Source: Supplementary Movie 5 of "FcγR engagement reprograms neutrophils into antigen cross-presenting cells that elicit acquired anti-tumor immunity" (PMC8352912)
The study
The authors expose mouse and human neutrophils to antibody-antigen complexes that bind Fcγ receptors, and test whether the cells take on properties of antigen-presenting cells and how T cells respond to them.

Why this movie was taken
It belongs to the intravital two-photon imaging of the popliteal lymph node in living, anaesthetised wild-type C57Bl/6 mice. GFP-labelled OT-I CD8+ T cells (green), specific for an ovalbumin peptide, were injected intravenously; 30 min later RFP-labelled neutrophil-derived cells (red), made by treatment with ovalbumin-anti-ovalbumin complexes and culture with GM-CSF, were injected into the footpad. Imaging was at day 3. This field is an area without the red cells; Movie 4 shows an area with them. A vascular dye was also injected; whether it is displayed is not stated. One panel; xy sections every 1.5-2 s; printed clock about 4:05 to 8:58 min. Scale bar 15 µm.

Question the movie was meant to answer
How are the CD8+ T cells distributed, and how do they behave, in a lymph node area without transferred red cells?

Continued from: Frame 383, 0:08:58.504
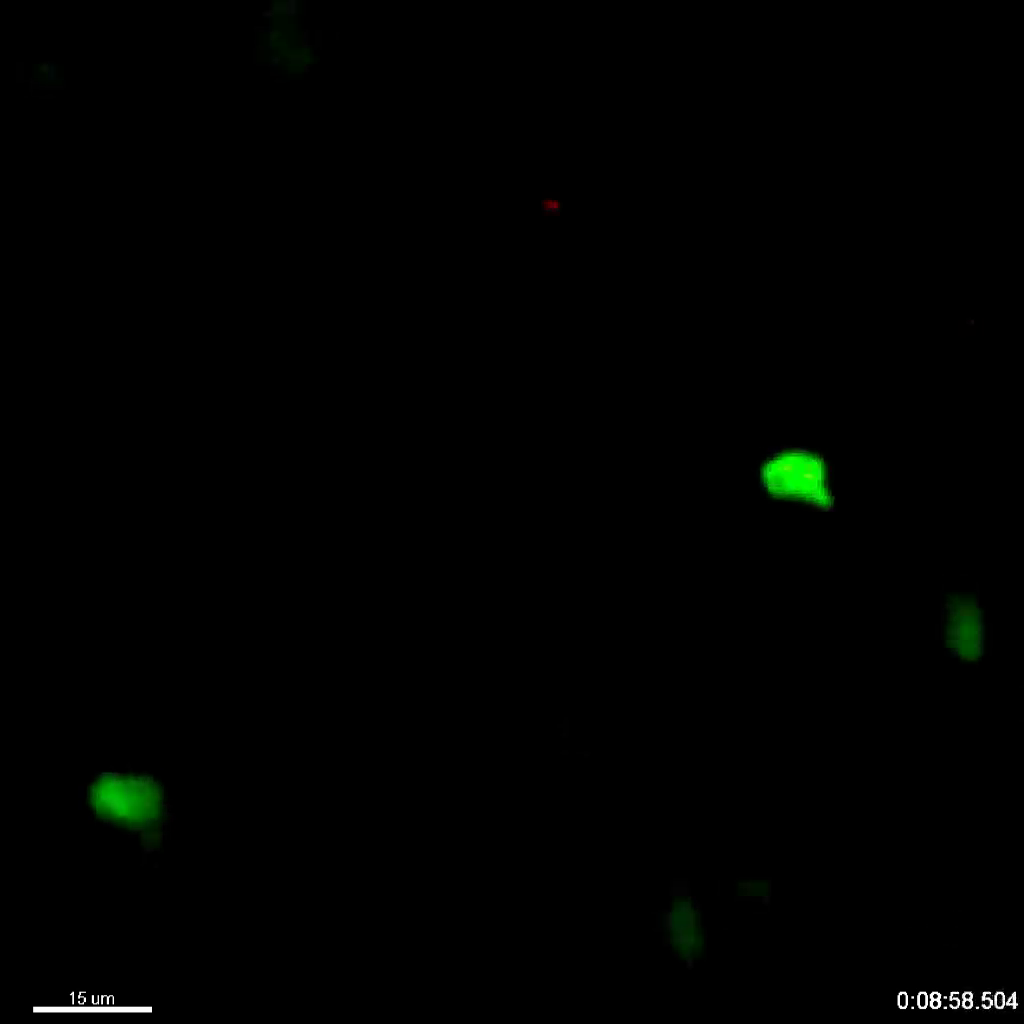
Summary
OT-I CD8+ T cells patrol the lymph node by amoeboid crawling. In other work, actin growth extends the front and myosin contraction brings up the rear (PMC4865483), letting each cell sample peptide-MHC on its neighbours. The shapes seen here fit that cycle, although neither protein is labelled.

About four to eleven GFP-positive bodies, usually seven, share the section at a time, mostly well apart. Early on, steps are small: the lowest cell completes one of about 4 µm by 4:57, and the isolated cell zigzags about 9 µm by 6:02. The lowest, now long, cell repolarises, stretches to 14 µm and withdraws its rear at about 5:52-5:58. The dim corner cell advances 6 µm by 6:34, then surges another 11 µm, mostly between about 7:00 and 7:17. A cell near the margin extends a front from about 7:48, moves 8 µm while turning by 8:27, and draws in its tail by 8:58.

The brightest cell reshapes throughout but ends only about 9 µm from its start, including drift. It may begin as a pair: earlier in the recording, at about 0:56, two OT-I cells meet and their outlines join, and the joint area here falls from about 96 µm² to 65-70 µm² by 5:08. A single cell spreading and tilting is not excluded.

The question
Without visible RFP-labelled cells, the OT-I cells are sparse and form no cluster. Some crawl in bursts, in different directions, while others reshape with little progress. The movie answers this clearly for distribution and partly for behaviour. The frames at 4:05, 5:34, 7:26 and 8:58 show the scattered cells; the sequences at 6:13-7:17 and 7:48-8:58 show crawling.

Close neighbours are few: the possible pair, and two faint bodies about 7 µm apart at 8:27 that then separate. One section over five minutes cannot give reliable speeds or show cells just above or below. In Movie 4, with RFP-labelled bodies up to about 200 µm² present, GFP covers roughly 20-25% of the field, against 1-2% here, so the contrast in T-cell density is large. Its RFP channel shows background noise that is absent here, however, so the display differs and a dim RFP cell could be hidden in this field. Two fields cannot show that neutrophil-derived cells cause the difference.

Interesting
1. The brightest cell remodels constantly but nets only about 2 µm per minute, while four other tracks net about 5-6 and one covers 11 µm within half a minute. In explanted nodes, naive OT-I cells averaged 8.7 µm per minute, and a nearly stationary group was seen during infection with an ovalbumin-expressing parasite (PMC2700268). This cell could be touching an unlabelled antigen-bearing dendritic cell, staying with a neighbouring T cell, or simply pausing. The difference is clear, its cause uncertain. Labelled dendritic cells, co-transferred polyclonal CD8+ T cells and MHC class I blockade would test this.

2. Two cells take the form of a bright knob with a dim fan (7:26). The newcomer then travels fan-first, suggesting a thin front and thick rear, whereas the long cell vanishes, suggesting exit from the section. Confidence is low to moderate. Fast z-stacks with an actin reporter would separate these.

3. Two RFP-channel specks, 1-2 µm wide, recur at nearly fixed sites; one persists to 8:58. They could be autofluorescence or fragments of transferred cells, perhaps held by resident phagocytes. No T cells gather around them. A few brighter spots, as at 5:45 and 7:42, last one frame and are probably noise or passing debris. Confidence is low. Nodes without transferred cells, spectral imaging, and staining for ovalbumin and phagocyte markers would test this.

